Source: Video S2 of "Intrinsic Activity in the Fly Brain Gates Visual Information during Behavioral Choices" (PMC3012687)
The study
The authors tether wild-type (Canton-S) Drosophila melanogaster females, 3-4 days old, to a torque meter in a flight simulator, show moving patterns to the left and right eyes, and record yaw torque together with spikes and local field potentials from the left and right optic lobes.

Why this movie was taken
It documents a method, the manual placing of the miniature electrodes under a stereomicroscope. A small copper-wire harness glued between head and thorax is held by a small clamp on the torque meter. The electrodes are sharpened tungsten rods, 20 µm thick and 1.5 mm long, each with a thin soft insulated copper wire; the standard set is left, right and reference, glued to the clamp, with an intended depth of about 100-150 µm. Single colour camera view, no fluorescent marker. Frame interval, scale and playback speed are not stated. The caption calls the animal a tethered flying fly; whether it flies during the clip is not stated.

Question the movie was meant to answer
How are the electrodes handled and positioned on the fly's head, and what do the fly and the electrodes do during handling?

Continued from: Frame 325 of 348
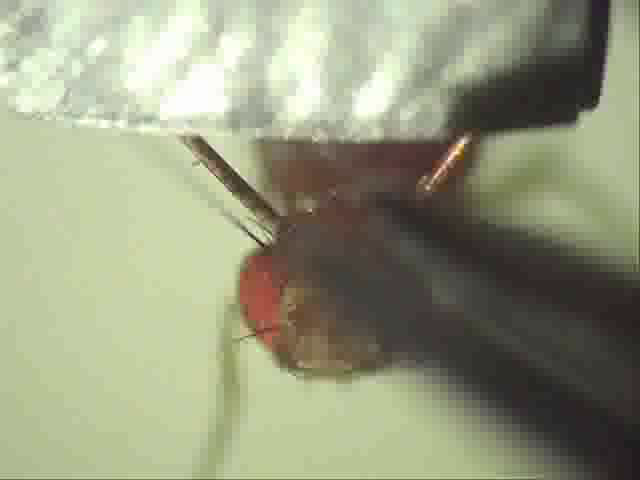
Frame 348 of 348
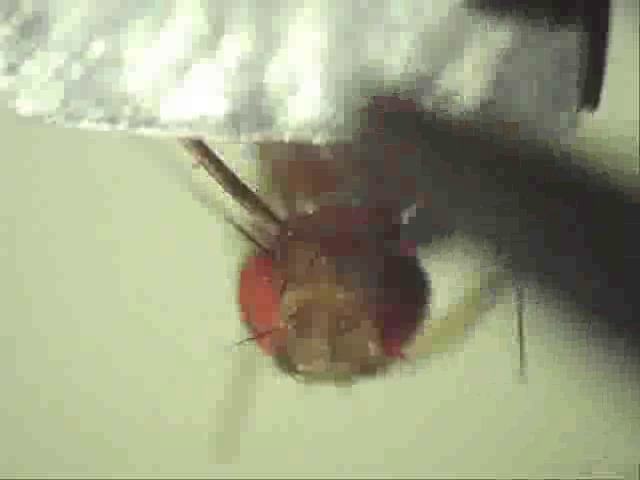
The fly keeps its legs busy on both sides of its head as the tool works over the far eye. On the near side a leg hangs under the head, swings outward to a slant, then shortens and fades beneath the eye. On the far side the foreleg comes into view as the forceps lift: a pale segment slants up from the lower eye margin to a darker end beneath the tool. No leg rubs the face, so struggling or searching for a foothold still fits best, and the dangling legs argue against flight.

Beside that foreleg a thin, straight rod hangs almost vertically. It shows before the leg emerges, keeps its thinness and angle throughout, and stands apart from the leg near the end, so it is probably the second electrode and not the tarsus. It stays nearly in place while the forceps lift well clear, which fits hanging on its lead better than being gripped, then shifts outward as the leg reaches its top; a push by the leg and a pull on the lead are both possible. Its point stays in open space, so this electrode is not yet in the brain. The forceps move off the face toward the harness junction, and the head shows no clear flinch. The line at the near eye's upper margin is unchanged, so one electrode has probably been placed, without a visible entry.

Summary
The compound eyes feed the optic lobes, where electrodes 100-150 µm deep should pick up spikes and field potentials. Known central and descending pathways then reach thoracic motor circuits. Here the fly is awake, with its head held by the copper harness. No frame interval is given, so times are frame numbers; frames 1-18 repeat one image.

Legs move from frame 19 on and keep flexing and extending, with short calmer spells (about 75-79, 287-296). Between 125 and 227 the fly throws legs out on both sides of the head, more like struggling or foothold search than grooming. The forceps grip a probable electrode (73-95), let it hang (about 131-157) and pick it up again as a straight, tapering rod (161-171). By 183 its tip blurs at the upper margin of the near eye, and after the forceps open (281-287) a long fixed line remains there, probably that electrode. A second thin rod hangs loose beside the far eye (about 25-31, 183-219, 306-318); the forceps close around its place from 315, and at 331-348 a rod hangs there again with its point free. The head shows no clear flinch whenever visible.

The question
The movie answers this partly. Hand-held forceps work around a head fixed by the copper arms. One probable electrode is carried as a rigid rod that moves with the tool (73-95, 163-171) and is brought to the near eye's upper margin. The second probable electrode hangs on its lead, returns to the same place after a leg sweeps through (199-210), and is approached last. The fly drives its legs throughout, while its exposed head stays steady. Steady flight is unlikely, since the legs dangle and swing, but the wings cannot be judged.

Entry through the cuticle, depth and a complete left-right-reference set are not shown. The line left at the near eye (287-348), about three-quarters of a head width long and without a match at the far eye, suggests placement without proving it. No leg movement can be tied to insertion.

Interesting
1. The fly struggles rather than flies, although its legs have no obvious lasting support. In the same paper's Video S3, a fly with electrodes in place shows wing-beat blur on both sides and no dangling legs. Handling, cold or restraint may favour leg programmes here. I am fairly sure about the legs, unsure about the cause. Test: film the wings and legs at high speed with and without tools nearby, adding an air puff.

2. No repeated face rubbing is resolved, even with tools beside head bristles. In other work, displacing single bristles elicits grooming aimed at that spot (PMC11026096). The tools may not touch them, or struggling may suppress grooming. Confidence is low, because the forceps hide much of the face. Test: deflect single bristles in tethered flies, with and without restraint, and score foreleg movements.

3. The struggling legs reach the loose electrode. The far rod is lost as a leg sweeps past (200-208), turns up nearer the midline among leg tips (232-261), and shifts as a foreleg meets it (345-348). A leg may be pushing or hooking it, which would make leg movement a hazard for placement. Confidence is moderate for the rod and low for contact, since depth is unknown. Test: film from two angles and compare electrode displacement with legs free and legs restrained.

